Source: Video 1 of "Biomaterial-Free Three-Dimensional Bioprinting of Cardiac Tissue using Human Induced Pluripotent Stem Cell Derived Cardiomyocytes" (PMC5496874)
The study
The authors print single-layer patches from spheroids of human iPSC-derived cardiomyocytes (CM), human adult ventricular cardiac fibroblasts (FB) and human umbilical vein endothelial cells (EC), and test their structure and electrical behaviour at different cell ratios.

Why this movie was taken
It is a representative voltage optical mapping recording of a patch with CM:FB:EC 45:40:15, the highest fibroblast share mapped. The patch is stained with the voltage-sensitive dye di-4-ANEPPS; blebbistatin suppresses contraction. It is point paced at 37 °C, cycle length 2000 ms, and filmed with a 100 × 100 pixel camera. Top: map of the patch in false colour (blue to yellow; colour scale not given). Middle: action potential recording at the magenta dot. Bottom: pacing stimulus. The dashed vertical line probably marks the current time (not stated). The stimulus site is not labelled. Labels beside the traces are cut off; frame interval and spatial scale are not given.

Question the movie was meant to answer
How does electrical activity behave across a patch of this cell ratio during point pacing?

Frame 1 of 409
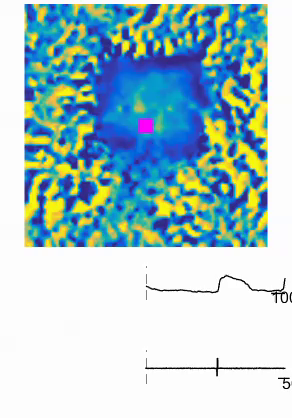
The patch is a single layer of fused spheroids in which cardiomyocytes, just under half of the cells, generate the action potentials. Normally, Na⁺ and Ca²⁺ entry depolarises a cardiomyocyte, K⁺ efflux repolarises it, and gap junctions pass current to its neighbours. Fibroblasts do not fire; in other cardiac cultures they can slow conduction by separating myocytes or loading them electrically, and endothelial cells add further non-excitable mass. Pacing therefore probes whether the remaining myocytes still form a connected network that one local stimulus can excite. Di-4-ANEPPS reports relative membrane voltage, and blebbistatin keeps contraction from distorting it.

At this moment the patch appears to be near rest. Most of it sits low on the map, somewhat higher in the middle than at the margins, and the recording site is sliding toward baseline. This could be the tail of an earlier repolarisation, but uneven or drifting dye signal could produce the same pattern, and one frame cannot separate them. The speckle outside the patch is noise, not excitation.

If the dashed line marks the present, the trace ahead shows a stimulus followed closely by an upstroke, plateau and recovery. A second upstroke begins at the cut-off edge without a visible stimulus, so a spontaneous beat is possible.

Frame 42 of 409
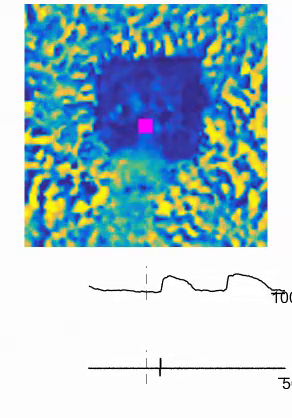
The patch settles into a long diastole. If an action potential ended just before the recording, K⁺ efflux in the cardiomyocytes has finished returning them to rest while Na⁺ channels recover from inactivation, making the network excitable again. The centre falls over about the first 100 ms and then more gradually toward the level of the margins. The signal is therefore not fixed, but a drifting baseline would fade the same way, so this does not establish late central recovery. A few small spots stay slightly raised, so local signal differences probably contribute. The recording site stays flat once the initial fall ends, with no slow pacemaker-like depolarisation.

Just beyond one edge, the signal rises gradually before any stimulus and does not sweep into the patch. That is too slow and too confined for a propagated action potential; baseline drift in a weakly fluorescent area is more likely.

The trace slides past the dashed line, supporting it as the present, with the stimulus just ahead. The later upstroke is now a full action potential without its own stimulus, strengthening the case for a spontaneous beat.

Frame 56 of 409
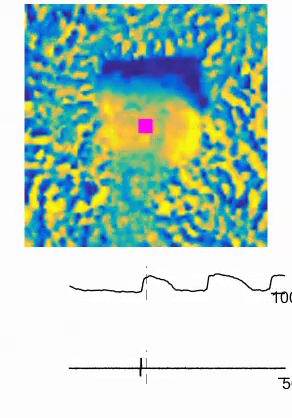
The patch fires and a wave of depolarisation crosses it, so the cardiomyocytes still form a connected network despite the high fibroblast share. It stays at rest until the stimulus; within about 10 ms excitation appears along the margin next to the weak-signal area, passes the recording site and bows toward the opposite margin. Probably Na⁺ current drives each upstroke and gap junctions carry depolarising current to resting cells ahead. The close timing suggests capture by an electrode near that margin, though one beat cannot exclude a coincidental spontaneous one.

The front is continuous but uneven: the far margin and one adjoining corner are still at rest while cells behind have reached the plateau. A notch near the starting margin lags, then partly fills, from locally weak coupling or poor signal.

The raised signal beyond that margin partly faded before the stimulus, consistent with drift. Further along the trace, a third upstroke, again without a stimulus, follows the second at nearly the same interval as separates the first two, suggesting a regular intrinsic rhythm.

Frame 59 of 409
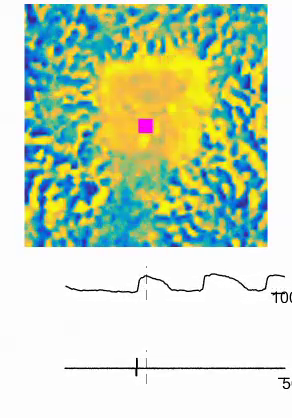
The wave finishes activating the patch: cardiomyocytes across almost all of the tissue are now depolarised together, so this fibroblast share produced no lasting conduction block on this beat. The front did not advance evenly. It reached one far corner first while depolarisation also spread inward from the opposite side, leaving a shrinking resting pocket near the other far corner that fired last. Unequal myocyte coupling or fibroblast loading could cause that lag, but so could an oblique path from an off-centre starting point.

With no resting cells left ahead, the wave dies out at the far edge. It probably cannot turn back because Na⁺ channels in the cells behind are still inactivated while Ca²⁺ entry holds their plateau. Activation takes about a quarter of the recording site's action potential, so first and last cells overlap in plateau.

The band beside the recording site has filled, indicating excitable tissue with a delayed or slower rise. The notch at the starting margin remains weak and noisy, favouring poor signal there.

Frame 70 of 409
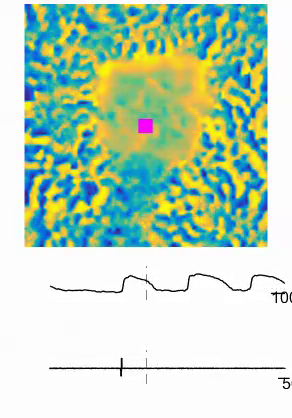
The cardiomyocytes move through the late plateau and start to repolarise, probably as Ca²⁺ entry wanes and outward K⁺ current gains. The recording site has lost about a third of its amplitude, with its steep recovery just ahead, and no new stimulus or wave appears.

Recovery does not retrace activation. The weak-signal notch at the starting margin falls early. The interior of the far half fired about 30 ms later than tissue around the recording site, yet it is falling alongside it. Its action potentials are therefore probably shorter, by something like 20 ms in 200, perhaps from uneven ion-channel maturity or fibroblast loading. The far and lateral margins stay highest; late activation explains only some of this, and residual contraction or drift at the edges could contribute.

The opening pattern of a raised centre and low margins is reversed here, so it is not a fixed way in which this patch recovers. The paced action potential is also shorter than the next, unstimulated one, despite its longer preceding rest, so duration varies between beats as well.

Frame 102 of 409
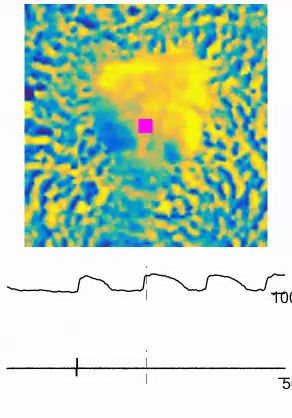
The patch now fires on its own. After full repolarisation and a quiet diastole, part of the far half's interior brightens faintly; excitation then fills the far side and one flank and reaches the recording site, with no stimulus. This supports the spontaneous beat inferred earlier and shows it starting away from the paced margin, so the electrode did not trigger it. Young iPSC-derived cardiomyocytes often self-depolarise, probably through pacemaker current and Ca²⁺ cycling. A delayed afterdepolarisation is possible, but sustained re-entry is unlikely because the whole patch rested in between.

The wave runs roughly opposite to the paced one, so coupling carries excitation both ways. The opposite flank and a small patch at the paced margin are still at rest, whereas the far corners have fired. The earlier far-corner lag therefore probably reflected the route taken rather than a fixed local defect.

The weak-signal area rose again in diastole without launching this wave, and another unstimulated upstroke enters the trace, extending the regular rhythm.

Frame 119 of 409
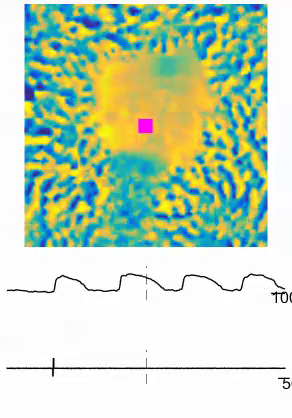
The spontaneous wave completes its sweep, then the cardiomyocytes hold a shared plateau before starting to repolarise. The lagging flank and the small resting patch at the paced margin both fire, so they were late, not blocked; the weak-signal notch stays low.

Recovery now broadly follows activation: tissue near one far corner, part of the side that fired early, falls first, while the late-firing flank stays highest. After the paced beat the far half had recovered alongside tissue that fired well before it, which hints at slightly short action potentials there; its lead now comes mostly from firing early. The far margin no longer stays high as it did then, which favours late activation over fixed edge drift as the earlier explanation.

The recording site has lost only about a quarter of its amplitude. Three unstimulated beats already follow one stimulus, at slightly shortening intervals, so the intrinsic rhythm outruns the 2000 ms pacing, and a later stimulus could land in refractory tissue.

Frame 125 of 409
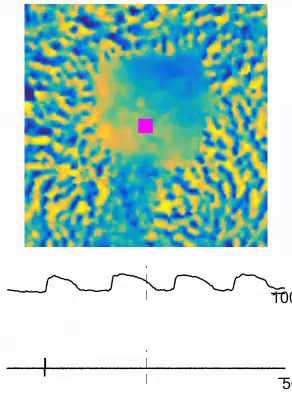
The patch repolarises from its early-firing side toward its late-firing side. Recovery begins near one far corner, extends along the far margin and across the far half, then reaches the adjoining flank. The late-firing flank and parts of the paced side stay highest, and the recording site has lost nearly half its amplitude.

This gradient need not be a self-propagating wave. Each cardiomyocyte probably recovers on its own schedule, set by when it fired and how soon outward K⁺ current overtakes waning Ca²⁺ entry, while gap junctions let recovered cells draw down their neighbours' voltage. The far margin now falls with the interior, further weakening fixed edge drift. A tiny spot beside the recording site lags its surroundings, from weak local coupling or uneven signal.

Near-rest and plateau cells now coexist. Such dispersion can favour re-entry if an early beat arrives, but no stimulus or new wave appears here.

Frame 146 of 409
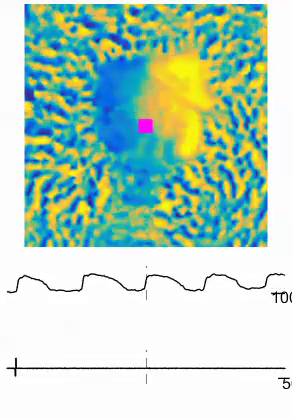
The patch recovers fully, then fires itself again from a small focus. The last depolarised cardiomyocytes, where the late-firing flank meets the paced margin, return to rest, so the uneven recovery did not lead to visible re-entry. After a quiet diastole without a stimulus, a small cluster inside the patch depolarises, about a quarter of the patch's width in from the early-recovering flank and midway along it. Excitation reaches that flank first, then spreads as a curved front toward both its ends and inward, reaching the recording site while the opposite flank still rests.

A discrete origin after whole-patch rest favours automaticity, probably from pacemaker current and spontaneous Ca²⁺ release, though triggered activity remains possible. The cluster must supply enough current to excite resting neighbours on every side, so its own coupling to them may matter as much as its excitability. The previous beat arose in the far interior, about a fifth of the patch's width away and some 5–10 ms ahead of this cluster, so the leading site has shifted a short way.

A fourth unstimulated upstroke enters the trace after a slightly longer interval, so the rhythm is not steadily accelerating.

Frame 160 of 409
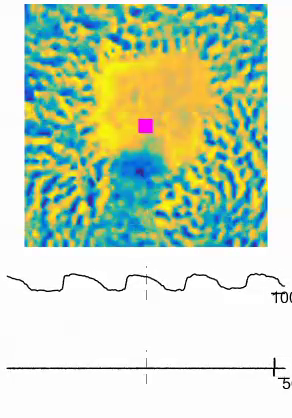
The spontaneous wave captures the rest of the patch. The front runs into the opposite flank, and its last resting strip, including the corner at the paced margin, fires without block. The cardiomyocytes then share a plateau, probably held by Ca²⁺ entry. Early signs of recovery appear first in the early-firing flank and interior, while the late flank stays highest, so recovery again broadly follows activation.

Beyond the paced margin, part of the weak-signal area falls slowly while the patch is depolarised. That decline began during the previous beat and continued through the diastole between them, so it is not tied to the action potential, and the wider area still rises a little with each beat. Slow drift under a faint voltage signal fits better than real hyperpolarisation.

The next stimulus enters the trace on the late plateau of an upcoming spontaneous beat, where inactivated Na⁺ channels would probably prevent capture. If the two stimuli are consecutive and 2000 ms apart, the intrinsic beats come roughly every 440 ms, about 135 per minute.

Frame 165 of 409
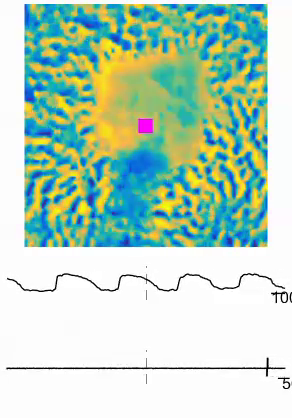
The cardiomyocytes leave the plateau at an accelerating pace, first in the far half's interior beside the early-firing flank. That region fades only slightly at first, then drops quickly, while the late-firing flank stays high and the recording site has lost roughly a third of its amplitude. Acceleration is expected as L-type Ca²⁺ channels close and hERG K⁺ channels recover from inactivation, each feeding further repolarisation.

Firing order explains most of this pattern. A small spot close to where this beat began recovers early, the end of that flank toward the paced margin fired later and lags, and the late flank trails both. On top of that order, action potentials in the far interior are about 20 ms shorter than around the recording site, as they were on the paced beat. That difference is small beside the 80 ms or so that this wave took to cross the patch. Patchy fibroblast loading or uneven ion-channel maturity could cause it; this recording cannot separate them.

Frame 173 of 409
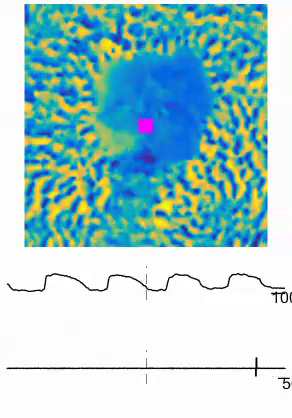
Repolarisation now sweeps across nearly the whole patch, probably because hERG and other outward K⁺ currents dominate as L-type Ca²⁺ current shuts off. The far half's interior and early-firing flank recover first, the end of that flank toward the paced margin soon catches up, and the recording site is almost back at baseline. The late flank follows except for its corner at the paced margin, which stays partly depolarised, as after the previous spontaneous beat. Late firing explains nearly all of that delay: the corner fired about 40 ms after the recording site and recovers about that much later.

The notch beside the paced margin kept falling until mid-repolarisation before rising slightly. It does not follow the patch's voltage, so drift in a weak signal remains the simplest reading.

Further along the trace, the plateau-phase stimulus is followed only by continued repolarisation to a flat baseline, supporting the predicted failure to capture.

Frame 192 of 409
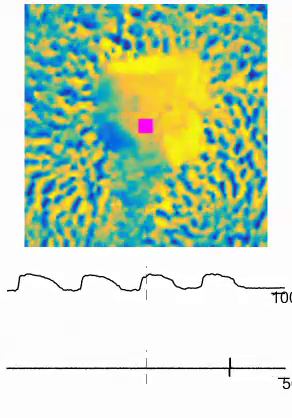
The patch finishes repolarising, rests briefly and fires itself again from the same small cluster, inset from the early-recovering flank, with no stimulus. Two successive beats from one site, after whole-patch rest, strengthen the case for a local pacemaker-like focus over a wandering origin. No slow diastolic ramp shows at the cluster before it fires. The ramp may be too small to see, and triggered activity is still possible.

From the focus, excitation runs to the nearby flank and along it in both directions, then crosses inward past the recording site and along the far margin. The late flank and its corner at the paced margin are still mostly at rest. That corner also recovered last in the preceding beat. Because it was high then and is low now, a true delay fits better than a fixed signal offset. Its distance from the focus is the simplest cause. Weak gap-junction coupling could add to it, but the paced wave reached this corner at about the same time as the recording site, so there is no fixed barrier to its firing.

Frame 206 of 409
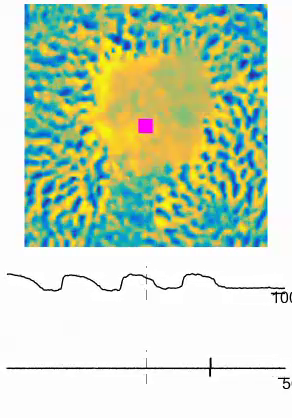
The second wave from the same focus captures the remaining tissue, and the cardiomyocytes then share a plateau before repolarising. The late flank fires quickly, leaving a small resting spot at its paced-margin corner that soon follows, so excitation reaches that corner late but is not blocked. Tissue along the paced margin rises over roughly 200 ms, beginning around the time the focus fired. That is too slow for an upstroke, so drift in a poor signal probably adds to it. The weak-signal area beyond it rises with the patch this time.

Recovery starts in the far corner nearest the focus, the far interior and a small spot near the focus; the late flank stays highest. This repeats the previous beat's sequence, as expected when the same site drives both and each region recovers a similar time after it fires.

Successive spontaneous action potentials shorten along the trace although their intervals barely change. Slow adaptation of Ca²⁺ and K⁺ currents could explain this, but the baseline also creeps up, so signal drift may contribute.

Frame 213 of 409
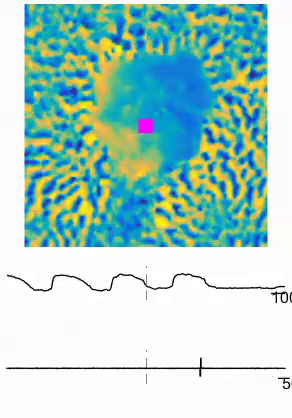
Rapid repolarisation crosses the patch from the early-firing flank toward the late one, probably as hERG and other outward K⁺ currents overtake waning Ca²⁺ entry. Recovery starts slowly around the focus and the far corner nearest it, then quickly spreads through the far half, and the recording site is now nearly at baseline. The late flank's rim and its paced-margin corner remain depolarised, as their late firing predicts. The adjoining part of the paced margin is high as well, but its slow, poor signal makes that harder to read as a long action potential. The corner fired about 50 ms after the recording site and is recovering later by a similar or smaller amount, so nothing here requires longer action potentials there.

Further along the trace, the flat stretch after the plateau-phase stimulus now clearly outlasts one spontaneous interval, so an expected beat is missing. The stimulus may have reset or suppressed the focus, or ended triggered activity; coincidence is possible. A slight rise at the cut-off edge is too small to interpret.

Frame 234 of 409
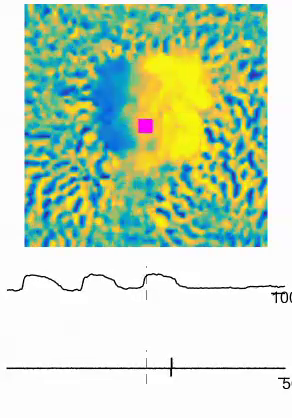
The patch recovers, then the same small cluster, inset from the early-firing flank, drives a third successive beat without a stimulus, so a stable local focus fits better than wandering automaticity. The late flank and its paced-margin corner return to rest before the cluster fires. Excitation then spreads to the nearby flank and both its ends, across the interior and just past the recording site. The late flank and that corner are still at rest, so the same order of firing repeats.

A strip at the paced margin stays high throughout diastole without exciting its resting neighbours. Its persistence makes drift, residual motion or weak signal more likely than a prolonged action potential.

The stimulus is now close, on this beat's plateau. The trace beyond it lacks an upstroke for more than two intrinsic intervals after this one, making a chance single missed beat less likely; reset or suppression of the focus, or terminated triggered activity, remain possible.

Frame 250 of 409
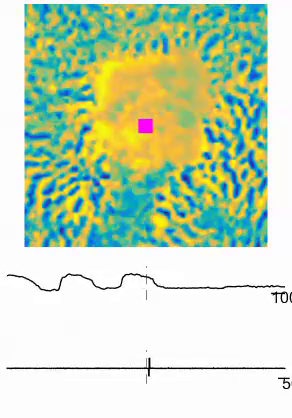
The third beat from this focus captures the rest of the patch, then the cardiomyocytes pass through a shared plateau into early repolarisation. The late flank fires from its far end toward the paced margin, shrinking the resting tissue to a wedge in the paced-margin corner, which soon fires too. The wedge's oblique edge suggests that a slanting front reaches this corner last. Path length may therefore explain much of its delay, with weak coupling a possible addition.

Recovery again begins in the far interior and in a small spot near the focus, while the late flank's rim stays highest. The same order over three beats mainly reflects the same firing order from one focus; regional differences in action potential duration are only about 20–30 ms.

The stimulus is about to arrive with tissue beside the paced margin still depolarised. Na⁺ channels there are probably mostly inactivated, so a new wave is unlikely. Cells near the focus are further into recovery, so current reaching them could still alter their later firing without capturing the patch, but that remains a guess.

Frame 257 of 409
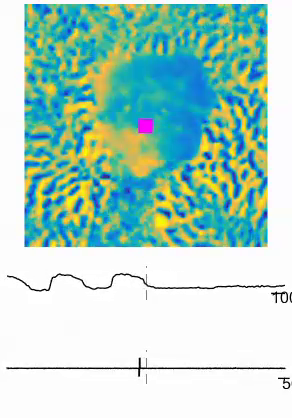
The stimulus reaches the patch during repolarisation and fails to capture it. No new front leaves the paced margin, and the recovery already under way sweeps on toward the late-firing flank. Tissue beside the paced margin was still depolarised when the pulse arrived, so most of its Na⁺ channels were probably inactivated, as predicted. The far interior and focus had begun to recover, but no regenerative current from the margin reached them.

Outward K⁺ current probably dominates now, taking the recording site from mild decline to near baseline. Its action potential is not visibly longer than the previous one, so the pulse added no obvious depolarisation there. If consecutive stimuli are 2000 ms apart, frames are about 10 ms apart and most of the patch recovers within roughly 50 ms.

The late flank's rim and the tissue between the recording site, its paced-margin corner and the paced margin remain high, as on earlier beats. Part of the margin stayed high through the last diastole, so late repolarisation may not explain all of it.

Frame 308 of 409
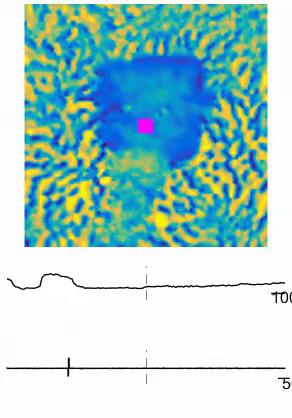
The patch falls silent after the stimulus. Its last depolarised tissue, the late flank and its paced-margin corner, is at rest within about 80 ms if the 10 ms frame estimate holds. The focus should then fire about 440 ms after its last beat, yet neither the cluster nor its neighbours show an upstroke, so exit block from a still-firing focus is not apparent. By now about 1.7 intrinsic intervals have passed.

The pulse came about halfway through the focus's cycle. In hiPSC-cardiomyocyte spheroids, a stimulus early in the cycle mostly did little or delayed the next beat, and firing resumed (PMC12900431). A pause this long is more than such a shift would give, so suppression by the pulse or the natural end of a triggered run are both possible. One occurrence cannot prove cause.

The interior begins to rise late on, without a front, just as the paced-margin strip, which had faded, brightens again. The strip does not excite its neighbours and the late flank does not change. Slow diastolic depolarisation is possible, but a simultaneous rise in separate regions, with the trace ahead creeping up for another second without firing, makes drift or residual motion more likely.

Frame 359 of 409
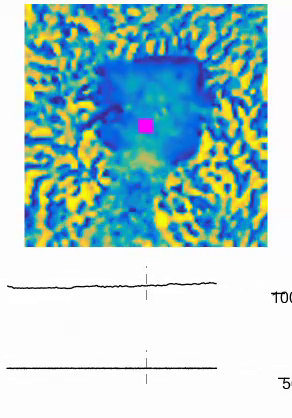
The patch stays electrically silent. No upstroke or front appears at the former focus or elsewhere, about 2.9 intrinsic intervals after the last beat, so two expected beats are now missing. The rest of the trace is flat enough to exclude a third at the recording site.

Before the first stimulus the patch had also been quiet for longer than one intrinsic interval, and the captured beat was followed by the run. That pattern favours triggered activity, perhaps Ca²⁺-driven afterdepolarisations fading as stores settle, over an independent, steady pacemaker. A suppressed pacemaker is still possible. The cells probably remain excitable, but at 2000 ms the next stimulus would fall after the recording ends.

The interior stays slightly raised while the far margin falls a little further. Opposite shifts in coupled resting tissue suggest drift more than diastolic depolarisation. The paced-margin strip rises and fades over several hundred milliseconds without exciting its neighbours, again fitting residual motion or drift.

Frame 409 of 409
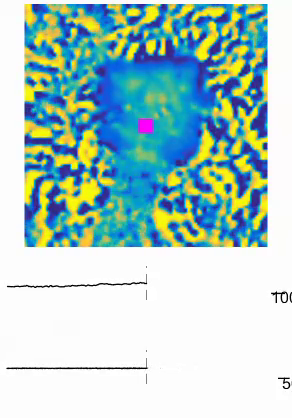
The patch ends the recording silent. No front leaves the former focus or any other site, about four intrinsic intervals after the last beat, so the focus has stopped rather than skipped a beat or two. This adds to the case for a triggered run that ended, though a suppressed pacemaker remains possible.

The interior rises slowly and patchily while the margins stay low. Slow diastolic depolarisation is conceivable, but gap junctions should smooth small spots in resting tissue, so drift or uneven dye signal is likelier. The paced-margin strip peaks early, then fades without exciting its neighbours. The raised centre resembles the pattern at the start although it now comes long after any action potential, so that opening pattern may also have been partly signal drift.

Overall, the cardiomyocytes remain coupled enough at this fibroblast share to carry one paced and four spontaneous waves across nearly all the patch. The patch did not follow the 2000 ms pacing one-for-one because a spontaneous beat had left it depolarised when the second stimulus came, not because conduction visibly failed. One patch cannot show that fibroblasts caused the irregular rhythm.

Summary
In this patch, probably through gap junctions, coupled cardiomyocytes carry depolarisation from cell to cell across tissue that is more than half non-myocytes. Assuming consecutive stimuli are 2000 ms apart, frames are about 10 ms apart. The patch was quiet until the stimulus near frame 52 (0.5 s) launched a wave, which crossed almost all of it by frame 59, within roughly 70 ms. Four unstimulated beats followed, near frames 100, 145, 188 and 232 (1.0–2.3 s), about 430–470 ms apart. The first began in the far interior; the other three came from one small cluster about a fifth of the patch's width away, inset from one flank. These waves took some 60–90 ms to cross. Recovery after each mainly followed the order of firing, so the opposite flank, which fired late, recovered late. Cells probably held a Ca²⁺-supported plateau, then repolarised through K⁺ current. The second stimulus, near frame 252 (2.5 s), met incompletely recovered tissue and launched no wave. The patch then stayed silent until the recording ended at frame 409 (4.1 s).

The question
Partly answered. During point pacing, this patch conducts a continuous but uneven wave across almost all its tissue (frames 56–59), so a 40% fibroblast share does not prevent propagation. Capture is not one-for-one: the patch fires four times without a stimulus (frames 102–250), and the second stimulus fails (frame 257) because a spontaneous beat has left the tissue depolarised. Silence follows (frames 308–409). Rhythm is therefore set partly by intrinsic activity. In engineered tissues of hiPSC-cardiomyocytes, 15% human cardiac fibroblasts already brought ectopic, spontaneous beats near 2 Hz and poor following of 1 Hz pacing (PMC7381987), which resembles this patch. The stimulus site is unmarked, only one paced beat was captured, and without a spatial scale conduction velocity cannot be calculated. One patch, with no other ratio alongside, cannot show what the fibroblasts contribute.

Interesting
The run began after a captured beat and stopped around the failed stimulus, which came about halfway through the focus's cycle. This could be Ca²⁺-driven triggered activity, or an automatic focus that the pulse suppressed. In hiPSC-cardiomyocyte spheroids, single stimuli mostly shifted the next beat and firing resumed (PMC12900431), so a lasting stop is unusual for a simple pacemaker. Confidence is high in the sequence, low in the cause. Repeated pulses at varied timing, sham recordings, Ca²⁺ imaging, and block of ryanodine receptors or pacemaker current could separate these.

Three beats arose from one cluster inside the patch, about a quarter of its width from the nearest flank (frames 146, 192, 234). Its cells may be more automatic, or coupled loosely enough to their neighbours to reach threshold. Confidence is high in the shared site, low in why. Longer recordings, then staining for HCN4, connexin-43 and fibroblasts there, would test this.

Action potentials in the far interior were about 20 ms shorter than around the recording site on paced and spontaneous beats alike, a small effect beside differences in firing time. The paced action potential, about 195 ms at half height at the recording site, was shorter than the spontaneous one after it, about 255 ms. Duration may vary with local maturity or fibroblast loading, and with Ca²⁺ and K⁺ current history. Confidence is moderate. Duration maps under pacing from several sites and rates, matched to cell-type staining, would help.

